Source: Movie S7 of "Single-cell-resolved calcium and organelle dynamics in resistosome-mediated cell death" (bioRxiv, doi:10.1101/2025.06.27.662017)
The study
Plant NLR immune receptors, once activated, assemble into complexes called resistosomes and trigger hypersensitive cell death. The authors switch on the helper receptor NRC4 at a chosen time in Nicotiana benthamiana leaves and film calcium and cell structures live. Leaves transiently express the sensor Rpi-blb2 and a copper-inducible pathogen effector, AVRblb2, which Rpi-blb2 detects. Copper solution is applied two days after agroinfiltration to start effector expression.

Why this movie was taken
It is one of a set following different organelles, here endosomes. Confocal time-lapse of leaf cells co-expressing two markers. Left: mOrange2-ARA7 (magenta), labelling endosomes. Middle: wild-type NRC4-GFP (yellow), showing where NRC4 is. Right: merge. The printed clock (read as h:min:s) runs from -12:00 to +7:41 min, about 3 s per frame; its zero is a reference point the authors set from the NRC4-GFP channel, not the time of copper addition. Scale bar 20 µm.

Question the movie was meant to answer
How do endosome movement and NRC4-GFP distribution behave over time after induction, and how are any changes in the two channels related in time?

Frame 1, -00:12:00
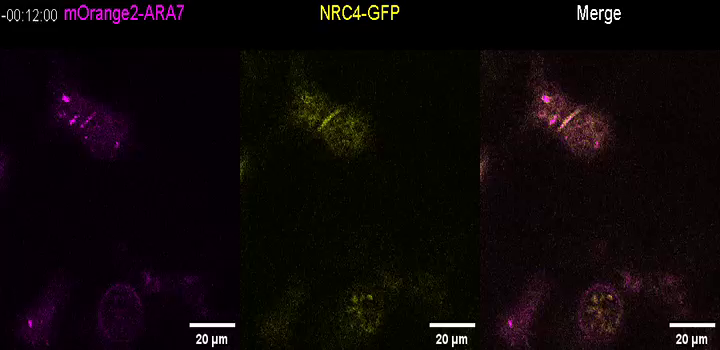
These are leaf epidermal cells in which a thin layer of cytoplasm is normally pressed against the wall by a large vacuole. ARA7 is a Rab5-type GTPase on late endosomes, which carry cargo to the vacuole. In living plant cells, endosomes typically travel on actin driven by myosin and with streaming cytoplasm, so their motion reports energy supply and an intact cytoskeleton. NRC4 is the helper: when Rpi-blb2 detects AVRblb2, NRC4 is known to oligomerise into a resistosome that gathers in spots at the plasma membrane and is thought to let calcium in. The experiment asks whether endosome traffic changes before, with or after NRC4 redistributes.

At this point NRC4 looks largely unclustered. NRC4-GFP is weak and diffuse in the upper patch, where the focal plane probably grazes the cortical cytoplasm of a single lobed pavement cell. The stronger line across the neck of the patch is probably a cytoplasmic strand or fold, since ARA7 haze and endosomes lie along it; a wall between two neighbours could look similar in one frame. ARA7 marks several discrete endosomes on and beside that line, plus a faint cytosolic haze, and they have no matching NRC4 spots. The oval below is probably a stoma; the GFP-channel spots inside it could be chloroplast autofluorescence. Endosome movement cannot be judged from one frame.

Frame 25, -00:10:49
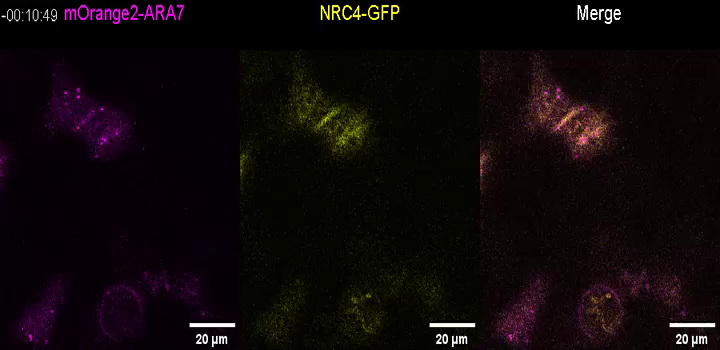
Endosome traffic is running normally in this upper cell, so at this stage it still has the energy and intact actin tracks that such movement needs. The ARA7 endosomes take up new positions every ten seconds or so: the bright group in the upper-left part breaks up into separate small bodies, and others come and go beside the strand at the neck. Some may have left the focal plane rather than travelled far, and individual endosomes cannot be followed reliably at this spacing.

NRC4 has not gathered into stable spots. The line at the neck thickens and branches for some seconds around -11:24 before thinning again, which a wall could not do, so it is probably a cytoplasmic strand. From about -11:02 the lower-right lobe gains a second, band-like NRC4 signal roughly parallel to it, which broadens by -10:49. Endosomes and ARA7 haze occupy the same band, so it is probably another strand or thicker fold of cytoplasm streaming through the focal plane and carrying both proteins. Early NRC4 recruitment to membrane is less likely, because the band changes shape within seconds.

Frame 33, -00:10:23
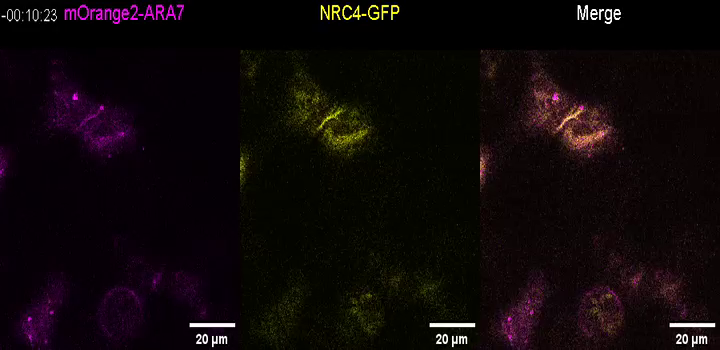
The cytoplasm of the lower-right lobe is still rearranging within seconds, which supports streaming rather than NRC4 recruitment. The earlier NRC4 band disperses into an even haze by about -10:34. From -10:28 a new curved band gathers along the far side of the lobe, leaving a dimmer middle. ARA7 haze follows the same curve, and at -10:23 it also outlines the strand at the neck, where the NRC4 line sharpens. Because a cytosolic pool of either protein would be displaced together, the vacuole is probably bulging into the focal plane and pushing cytoplasm aside; a small focus shift could look similar. Neither needs resistosome assembly, and NRC4 shows no stable spots.

In the upper-left part, separate endosomes come together between about -10:42 and -10:30 into one bright cluster that stays nearly in place to -10:23. They are probably pausing together, perhaps docked on actin, though fusion cannot be excluded. Endosomes elsewhere keep changing position, so traffic has not generally stopped.

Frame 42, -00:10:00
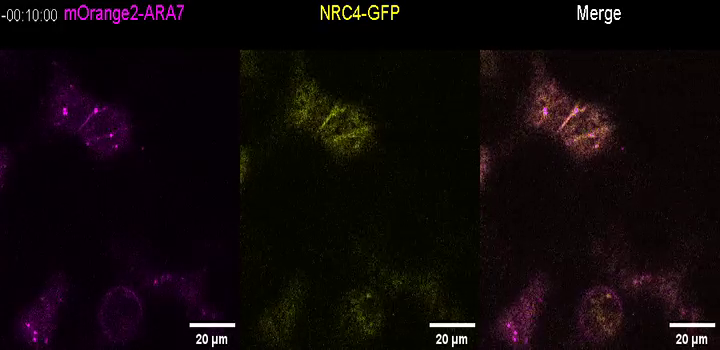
Cytoplasmic strands are remodelling and endosomes still travel, so the motility system remains active. In the upper-left part, the ARA7 cluster creeps until about -10:08, then shifts roughly 3 µm by -10:02, stretching as it goes. Its earlier stillness was therefore a pause; stop-and-go movement of this kind is typical of actin–myosin transport, though streaming could also carry it.

The line across the neck forks from about -10:19, stays branched through -10:08, and is nearly single again at -10:00. NRC4 and ARA7 haze both follow the branches, and an endosome sits at one tip. A wall could not split within seconds, so this is a mobile cytoplasmic strand, probably inside one cell. In the lower-right lobe, the curved band disperses by -10:15, and a thinner strand appears by -10:08, with endosomes on or near it at -10:02 and -10:00. NRC4 moves with cytoplasm here and shows no stable spots.

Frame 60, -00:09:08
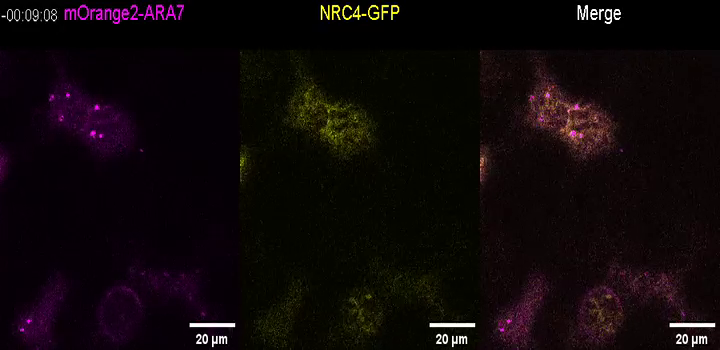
Endosome transport still works about nine minutes before the reference point, but it is uneven. In the upper-left part, the compact ARA7 cluster has separated into distinct endosomes by -9:49, and these spread further apart by -9:14, so the cluster was a temporary gathering rather than a complete fusion. In the lower-right lobe, endosomes line up near its lower edge at -9:34. By -9:14 several lie in a row at the base of the strand and a pair sits farther out. That pair is gone six seconds later, having moved away or left the focal plane.

One endosome stays at the strand's upper tip throughout, while the strand bends and fades below it. It is probably tethered locally, since its neighbours keep moving; a general motor failure would stop them too.

NRC4 follows cytoplasmic shape: the thin second strand disperses by -9:49, and from about -9:25 the haze becomes patchy around dim gaps, probably where the vacuole presses in. NRC4 still forms no lasting spots, and the endosome groups gain no matching NRC4 signal.

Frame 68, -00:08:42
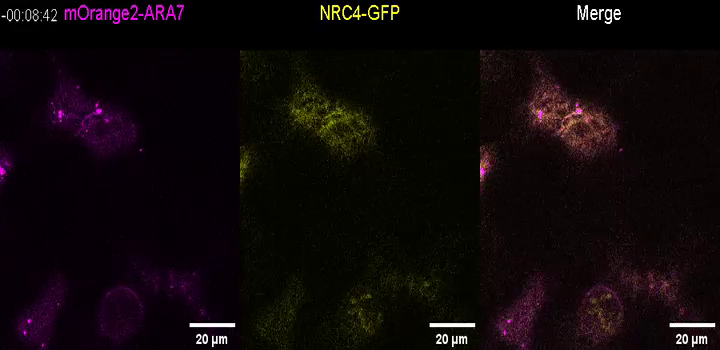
Endosomes are still being transported over long distances in the lower-right lobe. A bright ARA7 pair leaves the base of the strand at -9:08 and covers most of the roughly 14 µm to the far side by about -9:02, at 1.5 to 2 µm/s if these are the same endosomes. It then slows, fades at the edge and is gone by -8:42, probably having left the focal plane. In N. benthamiana, myosin XI-dependent traffic carries organelles at mean speeds of about 0.6–1.5 µm/s (PMC4591342), so this is normal fast transport, although streaming could also carry the pair, since its path follows a cytoplasmic band below a dim gap.

The endosome at the strand's upper tip holds its place throughout, so local tethering remains likely. In the upper-left part, neighbouring endosomes gather again into a compact cluster from about -8:50.

NRC4 and ARA7 haze again outline the same curved strand, which branches by -8:44. NRC4 still shows no lasting spots, so endosomes move normally before any visible NRC4 clustering.

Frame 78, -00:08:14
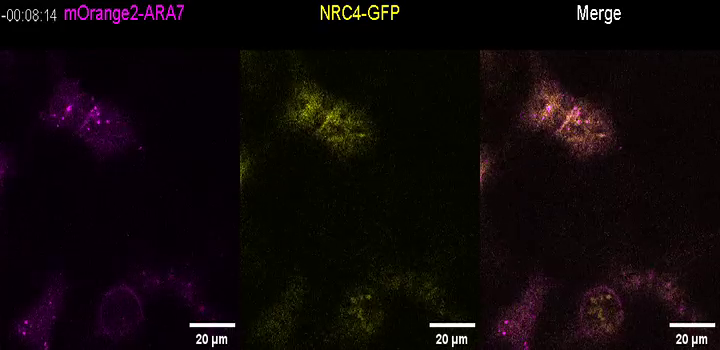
Endosomes remain mobile, and their groupings keep turning over. In the upper-left part, the compact ARA7 cluster holds until about -8:35, opens into a short row at -8:29 and becomes several separated endosomes by -8:22, so this second gathering was also temporary.

The bright ARA7 body at the strand's upper tip gives way to smaller endosomes scattered along the strand and into the lower-right lobe from about -8:29. My earlier single "tethered endosome" may therefore have been a small group held at a strand junction and now released. One isolated endosome beyond the lobe's far edge barely moves, showing that arrest can be local while neighbours travel.

NRC4 still outlines the bending, branching strand. By -8:20 it also marks a thin line toward the lobe's far side, persisting at -8:14, and a faint ARA7 streak follows the same path. This is therefore probably another cytoplasmic strand or fold carrying both proteins, not NRC4 recruited to membrane, and no lasting NRC4 spots have appeared.

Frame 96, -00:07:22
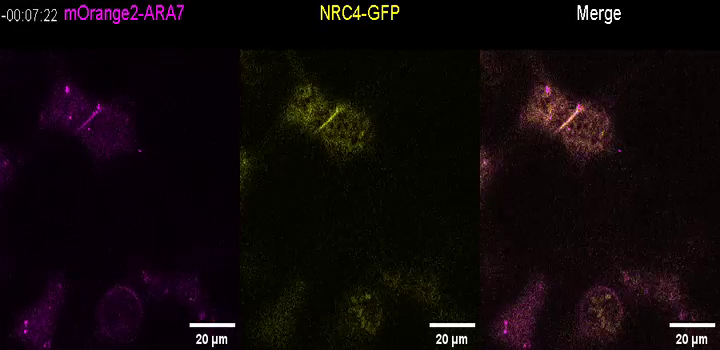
Endosome movement becomes quieter in this interval, possibly the first sign that transport is slowing, though NRC4 still forms no lasting spots. In the upper-left part, the endosome group reaches the upper edge by about -7:56, compacts, and barely moves from -7:48 to -7:22. The lower-right lobe loses most of its scattered endosomes by -7:39, leaving ARA7 mainly at the strand's upper tip; they have probably left the focal plane or joined that group. A pair in the lower-left cell also stays put. Earlier pauses reversed, so lasting arrest is not yet shown.

The cytoplasm calms too. The NRC4 strand toward the far side is gone by -7:48, so it was transient. The branching line at the neck becomes one straight, steady line from -7:39, in both markers, as expected if the strand has been pulled taut and its side branches withdrawn. Small dim gaps mottle the lower-right lobe's haze, but a similar mottling was there from the start, so it probably marks where organelles or vacuole folds lie close to the membrane and is no sign of slowing.

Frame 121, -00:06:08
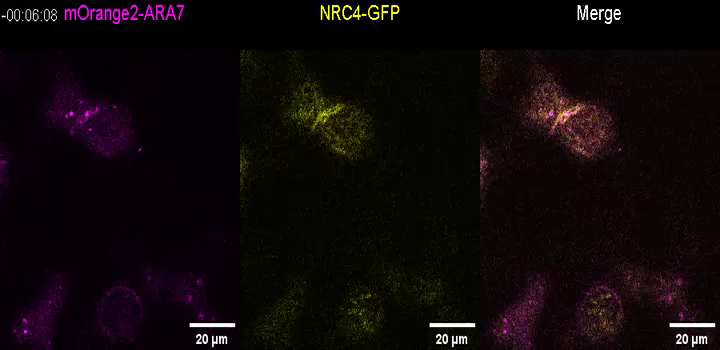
Endosome traffic picks up again, so the quiet spell was another reversible pause and not the start of arrest. ARA7 endosomes collect beside the lower part of the strand by -6:58 and form a bright group in the upper-left part at -6:41. By -6:32 several also line up along the strand, and by -6:19 they are spread toward its upper tip. The endosome parked at the upper edge fades and is gone by -6:19, having moved or left focus. The isolated endosome beyond the lower-right lobe and the lower-left pair stay almost still, so mobility remains locally uneven.

The cytoplasm resumes remodelling too. The strand at the neck pivots by -7:09, widens by -6:32 and is forked at -6:08, with NRC4 and ARA7 haze sharing its shape. Its NRC4 brightening there probably reflects gathered cytoplasm around the endosomes, since no lasting NRC4 spots form.

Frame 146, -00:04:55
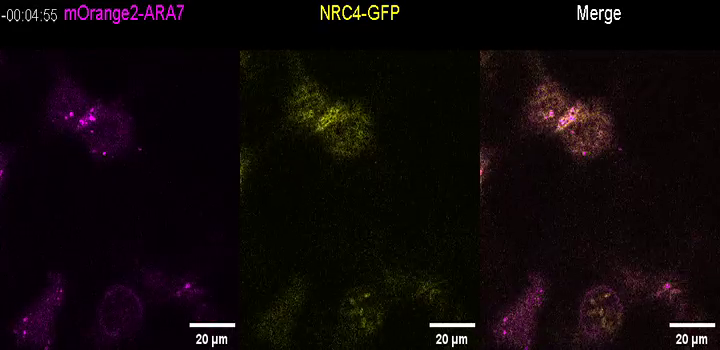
Endosomes gather into one pocket of cytoplasm on the strand at the neck and remain there, while delivery continues elsewhere, so this looks like local crowding rather than general arrest. An ARA7 endosome reaches the strand's lower tip by -5:58 and has moved back up or merged with its neighbours by -5:42. From -5:32 the endosomes pack together in the widened band, and the group is still there at -4:55, with its members shifting only slightly. In the adjoining upper-left part, a bright endosome also stays almost in place.

Transport persists: an endosome appears at the far lower edge of the lower-right lobe by -4:55, and a bright group arrives in the cell beyond the stoma at about -5:06.

The forked NRC4 line becomes a broad band with parallel edges and dim gaps, and ARA7 bodies lie between the edges. NRC4 is probably in cytoplasm squeezed around packed organelles, which would exclude it. NRC4 recruitment to membranes here cannot be excluded, but no separate, lasting NRC4 spots appear.

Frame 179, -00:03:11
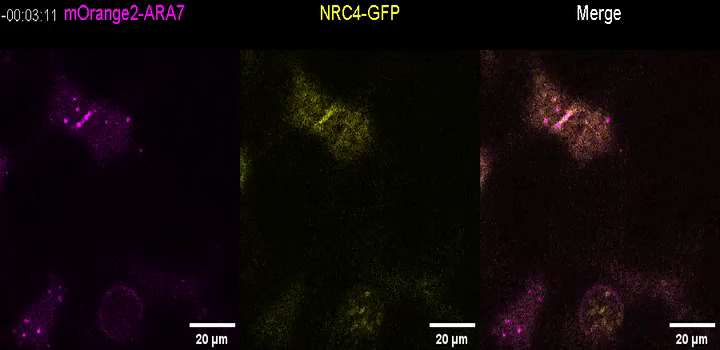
Endosome movement becomes more mixed: more ARA7 bodies are parked, but transport has not stopped. In the lower-right lobe, the endosome at the lower edge is gone by -4:40. Another appears near the lobe's top at about -4:36, reaches the far margin within roughly six seconds, some 8 µm at over 1 µm/s, and then stays almost fixed to -3:11. A bright endosome in the upper-left part also holds its place. Local tethering or weaker actin–myosin drive could explain these longer stops, but earlier pauses reversed. Beyond the stoma, the bright group splits by -4:18 and is gone by -3:48, so endosomes still move or leave the focal plane there.

The crowded pocket on the strand proves temporary. Its NRC4 band fades by -4:40, returns by -4:01, branches at -3:31 and narrows to one sharp line at -3:11. ARA7 endosomes and haze line up along it, so cytoplasm is probably still regathering into a strand. A steady NRC4 membrane patch is less likely, and no separate lasting NRC4 spots appear.

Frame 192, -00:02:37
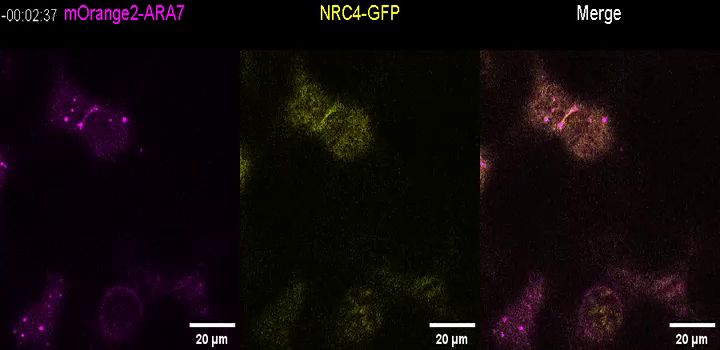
Endosome transport is now split between parked and moving bodies, with more of the upper cell's endosomes parked than earlier. In the upper-left part, several ARA7 endosomes keep nearly the same arrangement for the whole half-minute. In the lower-right lobe, the one on the far margin brightens by about -2:54 but shifts only slightly, perhaps joined by a neighbour or drawn into focus. Local tethering could hold them. A complete loss of motor drive is less likely, because an endosome appears at the lobe's lower edge at about -3:03 and is gone by -2:54, and bright ones appear in the patch at the far left from -3:00.

The strand at the neck is still remodelling: the straight row of endosomes thins from -2:54 into a curved line, leaving ARA7 bodies mainly near its lower end. NRC4 dims and bends with it, as expected for cytoplasm rather than a fixed membrane patch. Meanwhile the NRC4 haze over the whole patch brightens by roughly a tenth while ARA7 haze stays level. That could be the first NRC4 reaching the cortex or plasma membrane, but it is small. Beyond the stoma, NRC4 and ARA7 haze strengthen together by -2:37, probably as cytoplasm moves into the focal plane. NRC4 still forms no lasting spots.

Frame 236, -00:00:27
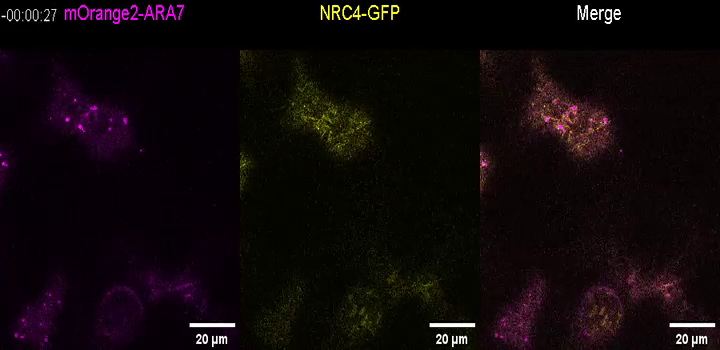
The upper cell changes state: its endosomes finish parking, NRC4 first brightens evenly, and it then condenses into fixed streaks. Six or so ARA7 bodies hold their arrangement from -2:37. One last body crosses the lower-right lobe at about -2:16 to -2:07, and after about -2:05 nothing in the patch clearly travels, so this stop outlasts most earlier pauses. Loss of actin–myosin drive or of streaming could explain it, but neither is measured here.

The even NRC4 haze reaches its highest level of the movie near -1:50, about 15% above that at -3:15, while ARA7 haze stays level. NRC4 also leaves the strand at the neck by -1:56, although ARA7 still marks that strand until about -1:10. NRC4 is therefore no longer following cytoplasm and is probably moving onto the plasma membrane. From about -1:35 the haze falls and fine straight streaks appear, with the longest in the same place from then to -0:27; ARA7 shows no matching mesh. This is probably the first visible NRC4 assembly.

Parking thus overlaps the even brightening and precedes the first streaks by about half a minute to a minute, which does not prove cause. In the lower-left cell and beyond the stoma, ARA7 bodies still rearrange, so arrest is not tissue-wide.

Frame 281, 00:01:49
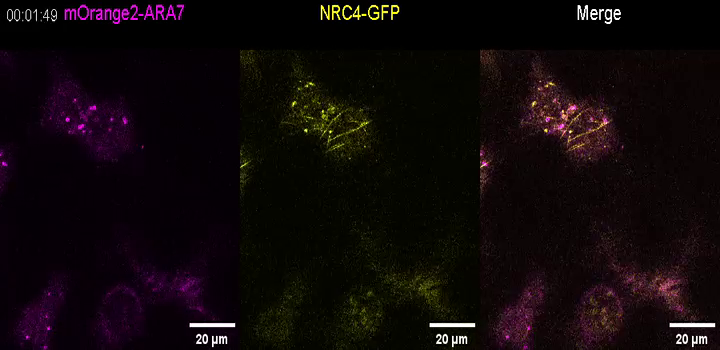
NRC4 now condenses into lasting structures in the upper cell, while the endosomes there stay parked. Streaks faint at -0:27 sharpen by 0:16 into straight filaments, the longest nearly 20 µm, alongside bright spots. Most hold their positions to 1:49 as the haze between them thins by about a fifth, so NRC4 is probably being drawn from a diffuse pool. The spots fit resistosome clusters at the plasma membrane. No cytoskeletal marker is present here, but in a companion movie with a microtubule marker, NRC4 filaments appear partly along the paths of cortical microtubules that have just lost the marker. These filaments may likewise trace former microtubules.

The ARA7 endosomes keep their arrangement. About three quarters of the NRC4 spots and filament peaks lie more than 1 µm from any ARA7 body, so endosomes are not the only assembly site. More than chance do lie within 1 µm, so some association is possible. Parking was complete before the spots appeared, so the spots cannot have caused it, though smaller, unresolved assemblies could have.

The patch at the far left gains a short NRC4 filament at the same time and its endosomes have parked too, so it may be another lobe of the same cell. NRC4 stays diffuse beyond the stoma, where cytoplasm still shifts, so timing differs between cells.

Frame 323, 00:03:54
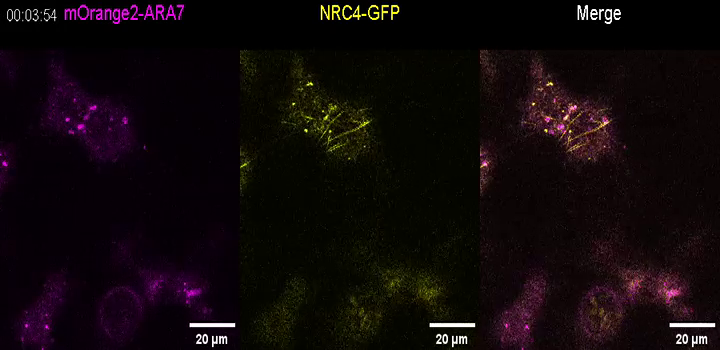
The upper cell has settled into a plateau: NRC4 stays in its filaments and spots, and the endosomes beside them stay parked. The long crossing filaments and brightest NRC4 spots keep nearly the same places to 3:54, with at most a few fine filaments becoming clearer. In living plant cells, cortical microtubules and actin usually remodel within minutes, so NRC4 is not simply decorating a dynamic cytoskeleton. Companion movies show the actin and microtubule markers losing their filaments around NRC4 assembly, so a stable NRC4 structure that outlasts its template is the likelier guess. The ARA7 bodies stay discrete and shift by less than about half a micrometre, so transport has stopped while the endosomes still look intact. Lost motor drive or streaming would explain this; endosome breakdown is not visible.

The cell beyond the stoma behaves differently. Its cytoplasm draws into two lobes by about 3:11, shared by ARA7 and NRC4 haze, and bright endosomes gather in the outer lobe. NRC4 stays diffuse there, without filaments. This contrast within one field makes a general imaging or wounding effect less likely and fits cell-by-cell NRC4 activation, though effector levels are not measured.

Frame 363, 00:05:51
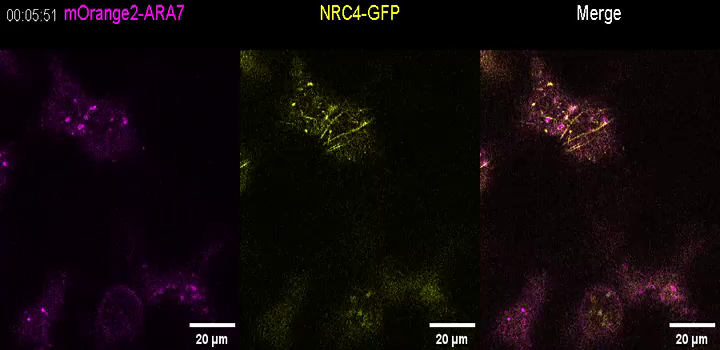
Two states now persist side by side. In the upper cell NRC4 remains in its filaments and spots, and the ARA7 endosomes stay parked, for a further two minutes. The arrest there has now lasted about eight minutes, far longer than any earlier pause of the whole patch. The endosomes remain discrete, so transport has been lost without visible endosome breakdown. The short NRC4 filament at the far left also persists.

The cell beyond the stoma still moves its cytoplasm. Its two lobes rejoin: ARA7 endosomes spread from both sides by 5:12, form a row bridging them by 5:29, and scatter again by 5:51, with NRC4 haze filling the same bridge. This fits active streaming or actin-based transport. In the lower-left cell, two endosomes that had held nearly still since about 3:54 separate: one moves off by 5:25 and is about 6 µm away by 5:42, so that stop was reversible.

NRC4 stays diffuse in both cells. Lasting arrest therefore goes with NRC4 assembly cell by cell, a correlation that leaves cause open.

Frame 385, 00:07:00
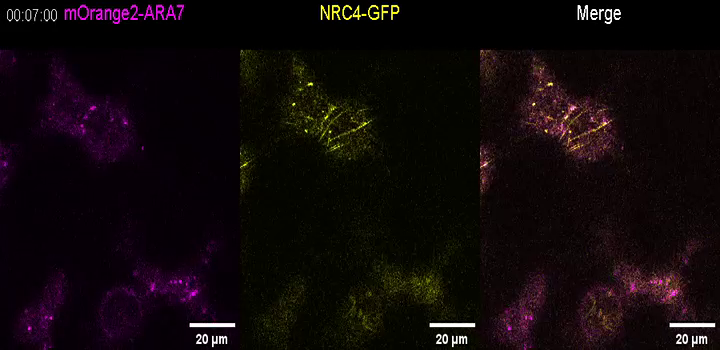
The endosomes in the upper cell begin to fade in place, while its NRC4 filaments and spots hold their positions. The parked ARA7 bodies keep their arrangement, but from about 6:10 to 6:25 some in the left half start to dim where they sit. By 7:00 one has lost well over half its signal and others about a third, leaving a few clear ones with haze still around them. The main endosome at the far left, beside an NRC4 filament, dims over the same period.

ARA7 may be leaving the endosome membranes, as Rab GTPases do when they are extracted to the cytosol, or the endosomes may be breaking down. They could also have sunk out of the focal plane, because the filaments probably lie closer to the plasma membrane. Bleaching alone is unlikely, since ARA7 stays bright beyond the stoma. There endosomes gather at the outer side by 6:47 and spread in a row again by 7:00, with NRC4 diffuse.

The stalled endosomes may therefore not stay intact, as I had suggested.

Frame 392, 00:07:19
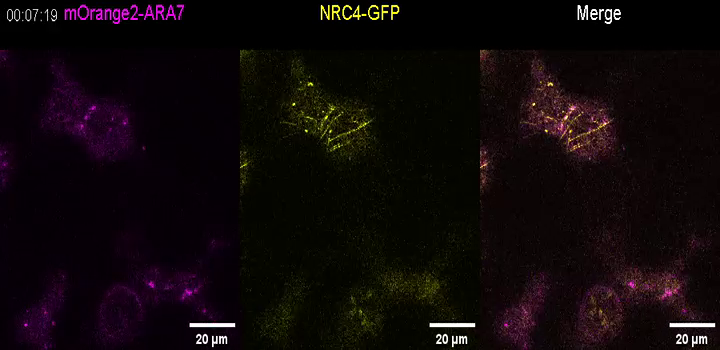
The upper patch remains arrested, and its loss of ARA7 endosomes does not visibly progress. The few bodies still clear at 7:00 keep their places to 7:19, as do the NRC4 filaments and brightest spots around them. The dimming before 7:00 was therefore partial. Wholesale endosome breakdown is less likely so far, while ARA7 release from some membranes or a small sink out of focus both remain possible. The far-left cell keeps its short NRC4 filament.

Beyond the stoma, transport continues: the row of ARA7 endosomes regroups within seconds, with bodies between the two sides still changing at 7:13. By 7:19 mainly one bright group remains on each side, the others having joined them or left the focal plane. NRC4 there is still diffuse haze, without filaments. Endosome motility is thus still lost only where NRC4 has assembled, though this association does not show which drives the other.

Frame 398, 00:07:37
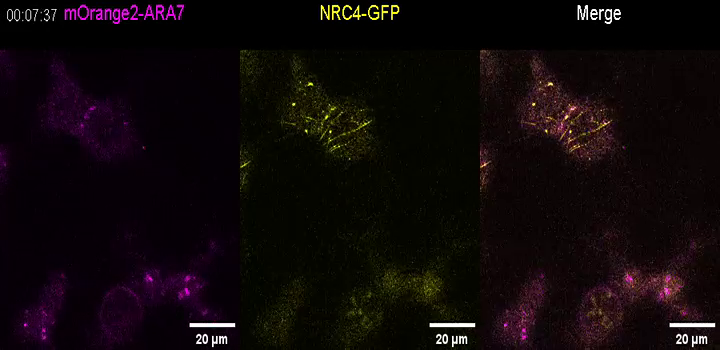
The arrested upper cell suddenly loses ARA7 signal, probably as the cell begins to lose its integrity. Until about 7:31 its ARA7 haze is steady. Between 7:31 and 7:37 that haze drops by about a quarter, while the parked bodies fade where they sit, most plainly the one on the far right margin. The patch at the far left drops in the same seconds, as expected if it belongs to the same cell. NRC4 haze falls by only about a tenth, and the NRC4 filaments and brightest spots hold their places.

The haze falls together with the bodies, so ARA7 is not simply passing from endosomes into the local cytosol. A drop this fast, confined to the arrested cell, fits cytosol draining from the cortex, for example after the vacuole or plasma membrane ruptures. Acidification, which can dim mOrange2, or cytoplasm sinking below the focal plane also remain possible; no membrane or pH marker is present.

In the cells with diffuse NRC4, traffic continues. Beyond the stoma, the outer endosome group opens into several bodies by 7:22, one appears between the two sides at 7:26, and they are regrouped by 7:37. In the lower-left cell, further endosomes come into view near its base. The drop is therefore not bleaching or a dimming of the whole field.

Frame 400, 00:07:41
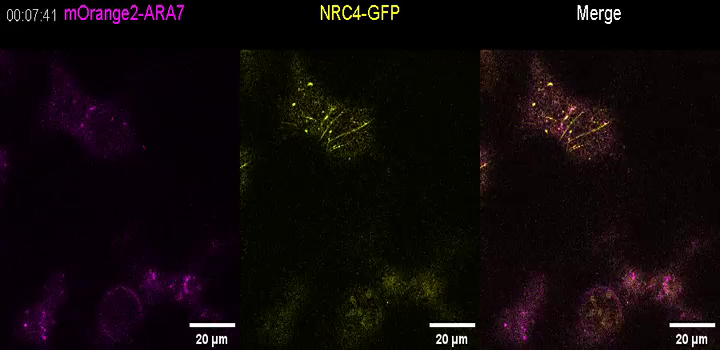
The upper cell's loss of ARA7 continues to the last frame. Its ARA7 haze, already well down at 7:37, slips further by 7:41, leaving it almost a third below its level ten seconds earlier. Several faint ARA7 bodies are still discernible at or near their parked positions, so complete endosome breakdown is not established. NRC4 filaments and spots hold their places and dim only slightly. In companion movies, cells with assembled NRC4 later lose both markers abruptly, so this may be the opening of the same collapse, but the movie ends before that can be seen. Beyond the stoma, ARA7 groups still change shape within seconds while NRC4 stays diffuse.

Over the whole movie, endosomes first move in a stop-and-go way while NRC4 is diffuse. Most are parked by about -2:37 and all by about -2:05, as NRC4 haze brightens evenly. Fixed NRC4 streaks follow from about -1:35, and lasting filaments and spots by 0:16. Early resistosomes too small to resolve could let in calcium, and high calcium is known to inhibit plant myosin XI (PMC3437519), which could stop transport first. That is a guess, since neither calcium nor actin is imaged here.

